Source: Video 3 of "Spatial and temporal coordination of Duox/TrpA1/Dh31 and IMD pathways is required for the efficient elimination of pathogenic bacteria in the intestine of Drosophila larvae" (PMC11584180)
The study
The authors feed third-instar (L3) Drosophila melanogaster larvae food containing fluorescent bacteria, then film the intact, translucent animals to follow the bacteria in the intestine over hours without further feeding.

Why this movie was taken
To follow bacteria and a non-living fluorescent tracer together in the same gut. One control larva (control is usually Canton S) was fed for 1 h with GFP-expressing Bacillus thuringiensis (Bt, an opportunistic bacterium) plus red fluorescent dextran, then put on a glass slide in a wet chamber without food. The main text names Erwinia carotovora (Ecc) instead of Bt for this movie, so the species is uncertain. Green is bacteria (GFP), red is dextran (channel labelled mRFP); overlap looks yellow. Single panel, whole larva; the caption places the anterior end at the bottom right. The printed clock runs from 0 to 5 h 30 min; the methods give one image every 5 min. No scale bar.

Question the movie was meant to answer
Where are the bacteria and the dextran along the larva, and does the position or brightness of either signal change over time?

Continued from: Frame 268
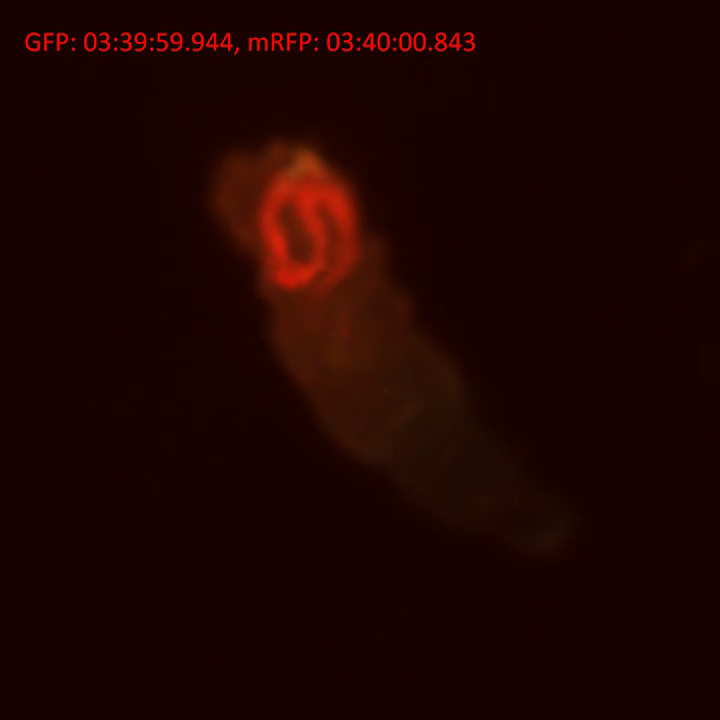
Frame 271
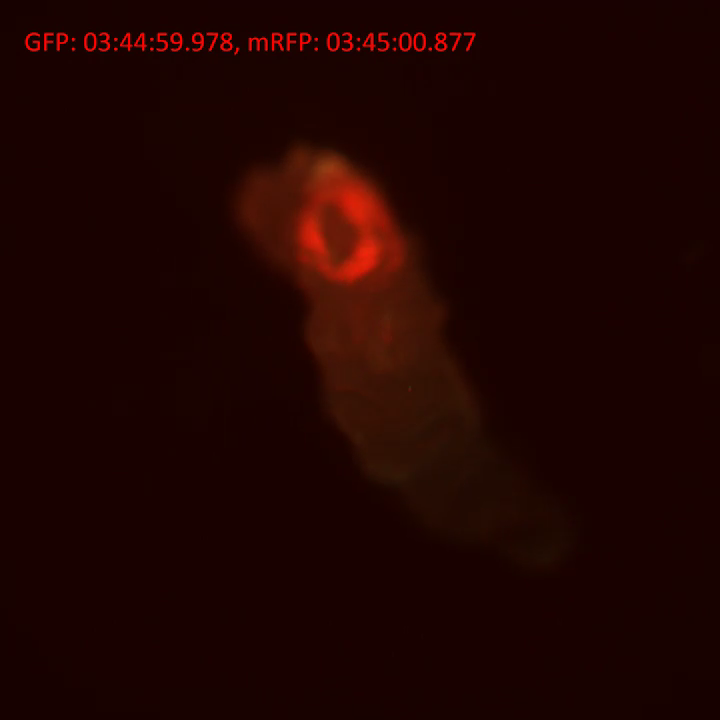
The gut is kneading the retained meal into uneven segments, so the more even filling at 3 h 40 min was temporary. The long oval with a separate outer limb has become a shorter, wider ring. Dextran is now bunched into bright, swollen stretches on the tailward, headward and one lateral side, with narrower, dimmer stretches between them. Visceral muscle contractions probably squeeze tracer out of some stretches and into their neighbours. However, the gap beside the inner limb has closed toward the tail, so overlapping limbs could account for part of that brightness. The whole coil shifted with the hind body, which is not luminal transit.

Two faint strands on the head side of the coil resemble leftover meal, but they show in both channels, with far more GFP-channel signal for their dextran signal than the dextran-filled neck had at 2 h 25 min. They are therefore probably autofluorescent, unlabelled gut folds, and little detectable tracer remains upstream. No hindgut filling is resolved.

Bacterial GFP remains undetectable in the coil, which leaves the cause of its loss unresolved.

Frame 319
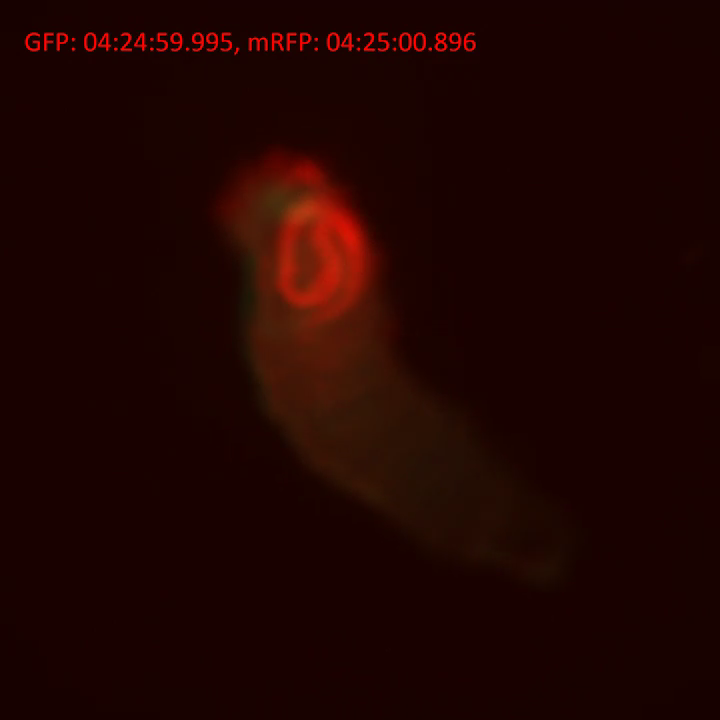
The gut still retains the dextran in its posterior coil, and the uneven segments of 3 h 45 min were again temporary. They become more broken up by 3 h 55 min, smooth into a ring with an outer limb by 4 h 05 min, bunch on the inner limb at 4 h 10 min, and now form a spiral of slimmer, evenly filled limbs. Visceral muscle probably keeps shuttling the contents back and forth without net transit. However, body-wall folds crossed the coil at 3 h 50–55 min, so some of that segmentation may have been optical. The faint head-side folds keep appearing in both channels up to 4 h 20 min, as unlabelled gut would, and are blurred in this softer image. The dextran-channel haze there is probably light scattered from the coil, not uncleared meal.

The hind body moved between exposures. The dextran-channel signal at the tail is therefore probably displaced spiracle and body-wall autofluorescence, although hindgut entry cannot be excluded from this image alone. The GFP along the flank is the same effect; no bacterial signal fills the coil, so retention of tracer still contrasts with lasting loss of bacterial fluorescence.

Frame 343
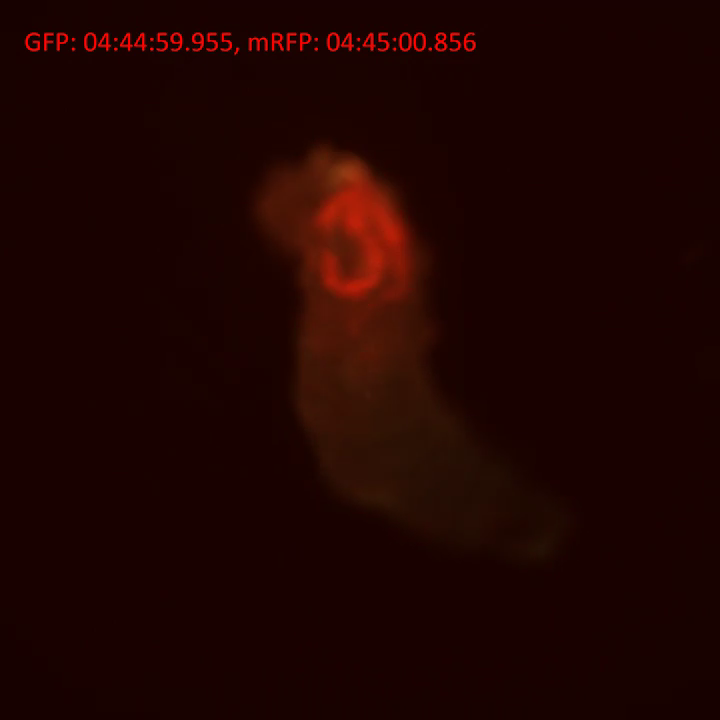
The gut continues to knead the dextran within its posterior coil without visibly passing it on. The smooth spiral of 4 h 25 min tilts by 4 h 30 min, bunches into bright segments at 4 h 35 min and tightens again at 4 h 40 min. It is now an uneven ring with a gap on one side and a separate outer limb. Visceral muscle probably drives much of this reshaping, but hind-body movement also tilts the loops and changes their overlap. The coil looks somewhat dimmer now; with no matching downstream signal, depth, bleaching or dilution are likelier than emptying. The haze on its head side is no brighter than before, so no tracer is visibly flowing back.

At 4 h 30, 4 h 35 and now, the tail outlines align better and its patch appears in both channels. The strong dextran-channel tail signal at 4 h 25 min was therefore very probably displaced autofluorescence, which weakens the case for hindgut entry. No bacterial GFP returns in the coil; the brief GFP edge at the head fits movement between exposures.

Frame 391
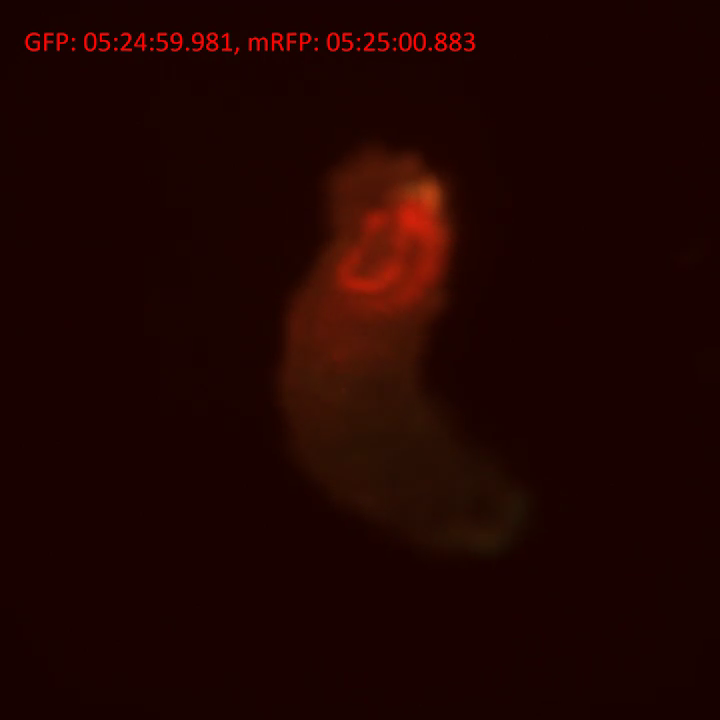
The gut keeps the dextran in its posterior coil to nearly the end of the recording, still reshaping it without visible onward transit. The ring of 4 h 45 min becomes a spiral by 4 h 50 min, rounds up by 4 h 55 min, bunches tracer in one limb at 5 h 05 min and in the outer limb at 5 h 15 min, and now opens into a slanted loop with a broader, dimmer outer limb. Visceral muscle probably shifts contents among the limbs, though hind-body bending also changes their overlap. The coil brightened again after 4 h 45 min, so that dimming reflected depth or tilt more than bleaching or dilution.

At 4 h 55 min, tail signals separate because the larva moved between exposures; they realign afterward, so the tail patch is largely autofluorescent and not returning bacteria. It is now brighter in the dextran channel relative to GFP than in the first two hours. Light from the coil beside it would explain that, but a little tracer in the hindgut cannot be excluded. Bacterial GFP remains undetectable. Bacteria and dextran thus had different fates: bacterial fluorescence was lost in the anterior loop, while tracer travelled on and was retained. Killing probably contributed, but GFP alone cannot prove it.

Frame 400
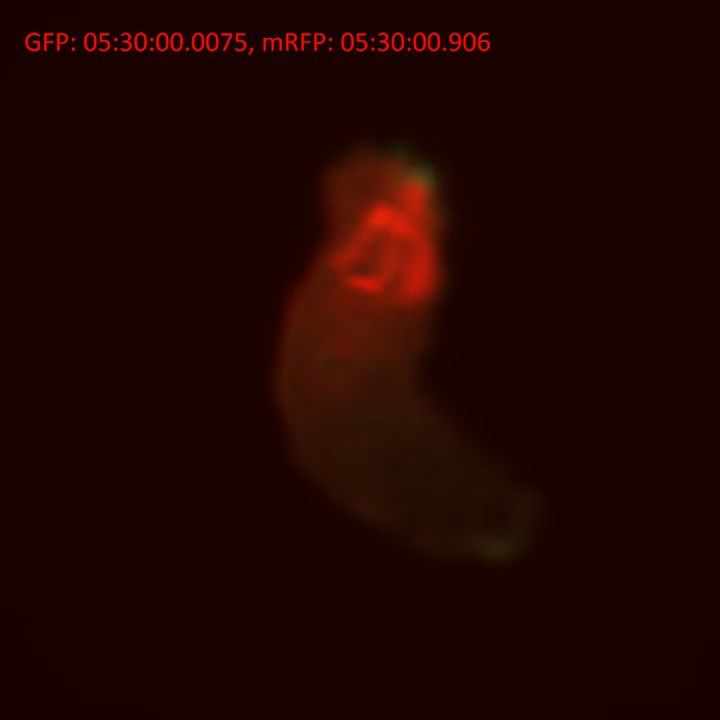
The gut ends the recording with the dextran still held in its posterior coil and still being rearranged. At 5 h 25 min the inner loop was open toward the tail. A thick, bright stretch now closes that side, the flank limb is fuller, and the headward turn has shrunk to a short bright segment with dim junctions. Visceral muscle has probably squeezed tracer from the headward turn into neighbouring limbs, though tilted, overlapping loops could look similar. The bright limb reaching toward the tail was already partly visible, so it is not clear evidence of hindgut entry.

Bacterial GFP has not returned. The GFP-channel rim at the tail and flank fits autofluorescence displaced by movement between exposures. In adult flies, reactive oxygen species trigger gut contractions through TrpA1 and the peptide DH31, which speed the expulsion of bacteria (PMC6138423). In larvae, DH31 cells lie at a valve-like bend ahead of the acidic midgut (PMC2933646). The same signals might therefore have held the bacteria anteriorly here, an opposite outcome to that in adults, but testing that, and killing, would need mutants lacking the reflex or antimicrobial peptides.

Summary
The larval midgut moves its contents by visceral muscle contraction. Here bacteria and soluble tracer, swallowed in the same meal, met different fates. At 0 min GFP-labelled bacteria and dextran overlapped in a bent loop at mid-body, probably anterior midgut. For about 35 min the bacteria changed outline but stayed there, while dextran also filled adjoining limbs. From 40 min dextran appeared in a more posterior loop. Bacterial GFP drew out along the anterior limb, held its total until about 45 min, then dimmed to under a tenth by 70–75 min and was undetectable by 90 min, without bacterial signal appearing downstream. Between about 1 h 45 min and 2 h 25 min, the mid-body folds drained into a posterior coil, probably posterior midgut. The coil held most of the visible dextran until 5 h 30 min and repeatedly changed shape, partly through gut contraction and partly through body movement. No hindgut filling was resolved. Local bacterial killing probably contributed to the GFP loss, perhaps by antimicrobial peptides or reactive oxygen species; neither was imaged.

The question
The movie answers position and brightness clearly for this larva, but the cause only partly. Bacteria and dextran start together in the anterior loop (0 min). By 1 h 35 min dextran occupies mid-body and posterior folds, and bacterial GFP is gone. At 2 h 10 min dextran lies mainly in the posterior coil, where it remains at 3 h 45 min and 5 h 30 min. Dextran brightness fluctuates with packing, depth and tilt, but the signal persists; GFP does not return. Later GFP-channel signal is autofluorescence or a faint copy of dextran. Bleaching is unlikely, because GFP was stable through the first ten exposures; in a companion control larva fed Bt it stayed bright for about 3 h and vanished only by 6 h. One larva cannot separate killing from acid quenching, or settle which species was fed.

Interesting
1. Dextran moved on from 40 min, before GFP dimmed, while the bacteria stayed behind. The gut may hold particles but pass solutes, perhaps at the valve-like bend ahead of the acidic midgut (PMC2933646), or bacteria may stick or clump. In a companion movie, fluorescent Lp did reach the posterior gut and stayed visible, so particles are not always held. I am fairly sure of the order, unsure of the mechanism. Feed inert beads or heat-killed GFP bacteria with dextran, and film larvae lacking TrpA1 or DH31.

2. Total GFP held for about 45 min, then fell more than tenfold in about 30 min, within a limb still containing dextran. This fits progressive lysis, but also quenching. Reversible quenching should lift in the alkaline posterior midgut (PMC4890030), yet no GFP returned there. In a companion Rel mutant fed Bt, GFP persisted and later spread through the hind body, so the loss probably depends on immune signalling. Confidence in the fading is high, in killing moderate. Plate dissected gut segments over time and use a pH-resistant fluorophore.

3. The posterior coil kept dextran for over three hours while reshaping. Without new food behind it, onward transit may stall while mixing continues. Retention is clear; active mixing is only moderately certain because the larva moved. Image immobilised larvae every second with a muscle calcium reporter, then refeed unlabelled food and test whether dextran is expelled.

